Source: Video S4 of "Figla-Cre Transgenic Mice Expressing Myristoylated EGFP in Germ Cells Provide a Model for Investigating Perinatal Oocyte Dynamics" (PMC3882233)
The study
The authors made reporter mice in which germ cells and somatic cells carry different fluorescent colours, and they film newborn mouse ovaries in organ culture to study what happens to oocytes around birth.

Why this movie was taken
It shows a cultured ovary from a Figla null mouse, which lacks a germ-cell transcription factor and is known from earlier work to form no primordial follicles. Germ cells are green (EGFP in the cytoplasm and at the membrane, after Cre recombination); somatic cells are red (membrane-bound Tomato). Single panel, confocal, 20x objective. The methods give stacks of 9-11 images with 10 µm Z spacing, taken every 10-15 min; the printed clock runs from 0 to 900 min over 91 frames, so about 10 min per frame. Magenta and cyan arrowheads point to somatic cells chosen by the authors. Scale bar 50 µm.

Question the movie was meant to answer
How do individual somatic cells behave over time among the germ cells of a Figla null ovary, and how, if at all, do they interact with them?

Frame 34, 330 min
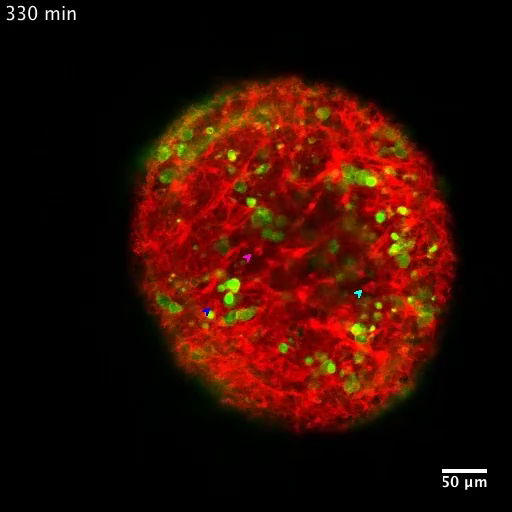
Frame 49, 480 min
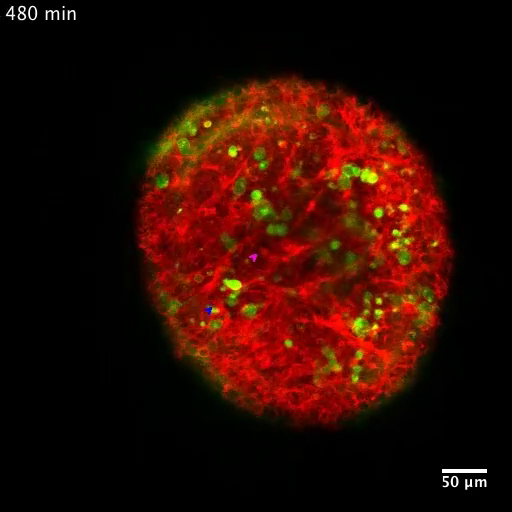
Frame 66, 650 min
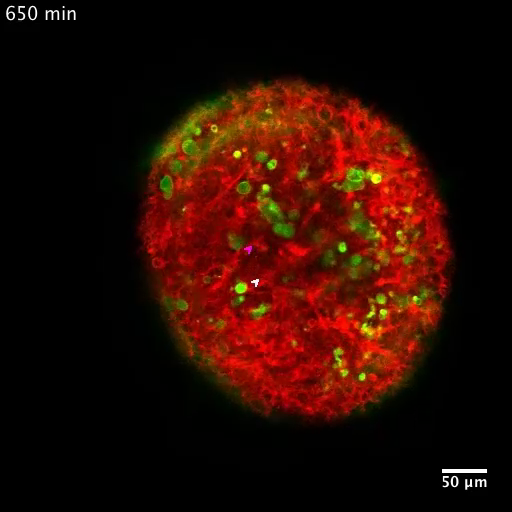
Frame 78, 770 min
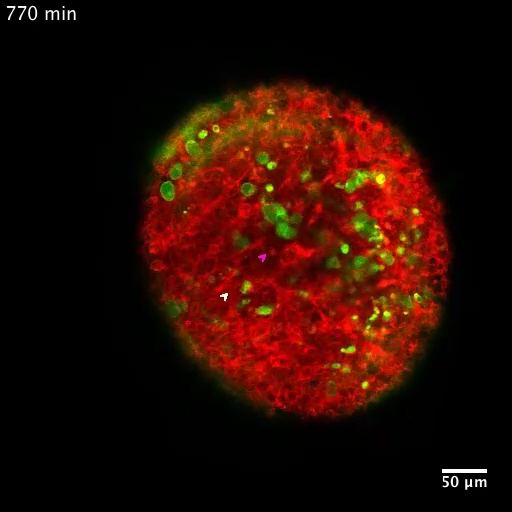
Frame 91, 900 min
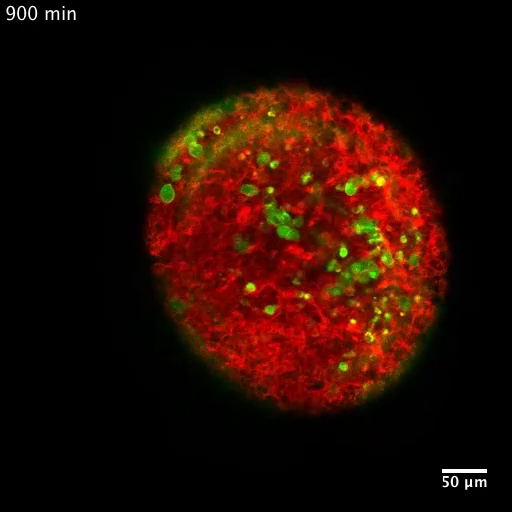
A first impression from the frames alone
Oocyte remains shift from mostly EGFP to EGFP plus Tomato during and after the somatic visit. At 720 min, with the marked somatic cell against it, the oocyte is compact and strongly EGFP-dominated. From 740 min it breaks up, and by 770-820 min the remnant is patchy and relatively richer in Tomato. By 840-900 min it is a smaller, rounded dual-marker body. The notes recorded the breakup and said no EGFP left with the visitor, but not this change in marker ratio on the remnant. The dual-marker body beside the third cell also became richer in Tomato before fading. It is established that EGFP dims in acid while tdTomato is more acid-resistant, so the shift could mean an engulfed, acidifying corpse. If so, the ratio would be a built-in readout of clearance stage. Engulfment is inference: loss of EGFP over a constant Tomato background, saturation early on, or a somatic membrane above or below would look similar.

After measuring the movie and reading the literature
Dying egg's remnant overlaps red tissue
In one dying egg cell followed in a mutant mouse ovary, the remnant left after break-up looked yellower because it lost about half its green signal and came to overlap red tissue beside it, so the colour change is not evidence of acid digestion, although acidity was never measured.

Acidity, engulfment and death of this oocyte could not be tested from the movies, and no second ovary could be measured. What follows concerns one body.

In a Figla null ovary most oocytes die within days of birth. The first reader saw one bright green oocyte, touched by a roaming red somatic cell, break up and become yellower, and suggested that the colour ratio might report acid digestion of an engulfed corpse.

The break-up is real. Between 720 and 760 min the compact, near-saturated body falls apart and its green signal drops by about 40%, then by half. Red in the core rises while the surrounding ring does not. The description fails as a lasting change in the main movie: the background-corrected ratio climbs from 0.10 to about 0.5, then falls to 0.24 by 900 min as green brightens again.

The file captioned Video S1 shows this same ovary, frame n of S4 matching its frame n+73 in 8 of 8 frames. This second rendering has no arrowheads. There green halves and stays on a plateau, and the ratio recovers only partly. So focus may explain some of the recovery, but not the initial loss.

The same file suggests where the red comes from. A red maximum lies beside the body before break-up; it keeps roughly its position and brightness while the offset between green and red shrinks from about 8 to 2 pixels, and the red-green correlation reaches 0.65. The simplest reading, at about 60%, is that the oocyte lost material and its remnant came to overlap red tissue already there. Several measurements count against this: position scatter is as large as the shift, red relative to the fading background grows a little, core red in the main movie begins to rise while the visitor is still present, and the target's red gain exceeds the control 95th percentile. True uptake by a red cell would give the same correlation. Acid quenching is not excluded, but nothing measured requires it.

It is not a general rule here: 2 of 16 other sharp green losses showed a red gain above that control limit. The body beside the third cell did gain red, yet almost no green remained at the end.

The source paper already reports phagocyte-like cells with degrading oocytes and F4/80-positive engulfment. Break-up into green debris is described in mTmG ovaries, and ratio sensing of acidifying corpses with a fused probe. Here red belongs chiefly to somatic membranes, so the ratio mixes overlap with chemistry. The proposed clearance readout is not supported.

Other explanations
1. Uptake by a red somatic cell, resident or visiting, without detectable acidification (about 22%). For: late co-localisation and rounding, and early red rise in main during the visit. Against: no red cup is resolved; in s004 most red gain follows the arrowhead's departure at frames 77-78.
2. Acidified phagosome, EGFP quenched and Tomato spared (about 8%). For: green falls with red persisting, and a partial quench followed by a plateau is allowed by s004. Against: the fall coincides with fragmentation and green recovers in main. Not excluded, since pH was not measured.
3. Focus change as the whole cause (about 5%; it probably contributes to the deeper dip and recovery in main). Against: the halving is present in both renderings.
4. Residual germ-cell Tomato (about 5%): Fig 1 places Tomato in germ-cell membranes before recombination. It could supply constant red.
5. Saturation: true before frame 74; the early ratio is unreliable, and true green loss may be larger.
6. Bleaching or gain: unlikely; box red falls slowly (123 to 118 in main, 111 to 95 in s004).
7. Colour compression: too small in simulation.

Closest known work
Nearest: PMC3882233 (source, opened in passages): same tissue, same movie and the same clearance idea, Figs 6A and 6C; no ratio measured.
PMC12796176 (opened in passages): live mTmG ovaries in which dying oocytes break into GFP-membraned vesicles and surviving oocytes engulf them. Same green break-up; differs in genotype and in the eater being an oocyte.
PMC11024195 (opened in passages): mCherry-EGFP fusion whose red/green ratio rises as corpses acidify, blocked by bafilomycin or chloroquine. Same readout as proposed; differs in that both markers are on the target.
PMC4922577 (abstract only): corpse acidification by Drosophila ovarian follicle cells.
What is left as new: only the two-colour trace of one body, which does not establish a mechanism.

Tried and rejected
Arrowheads: masked in main, absent in s004. Chroma subsampling: simulated, small. Focus: compared across two renderings. 
Generality (not inspected by eye): 160 tracks in s004 gave 17 events with EGFP falling below 62%, one of them the target (+17 red). Of the other 16, 2 exceed the control 95th percentile of 14.5: (241,312) +26 and (285,269) +15. One at (368,305) has +14 with the ring falling by 29. Median of all 17 is -1; the 91 control windows have median 1 (10-90%: -9 to 12). 
Neighbours: the body below loses most of its green and its red excess drifts from about -22 to -13 but stays below background; the lower-right body starts at +6.5 and then stays at -5 to -19. 
Third-cell body: over main frames 48-54 green excess falls from 109 to 26 to 8 while red excess goes 17, 40, 36; the track then jumps. The first reader is right that red rises there, but at frame 54 almost no green remains. 
Population: raw R/G rises as bodies dim (median 0.53 at the brightest, 1.75 at the dimmest); the background-corrected median is 0.11 to 0.22 in 8 of 9 brightness bins and 0.40 in one, with no steady trend. The target at its peak sits near the 90th percentile for its brightness, so it is at the high end.

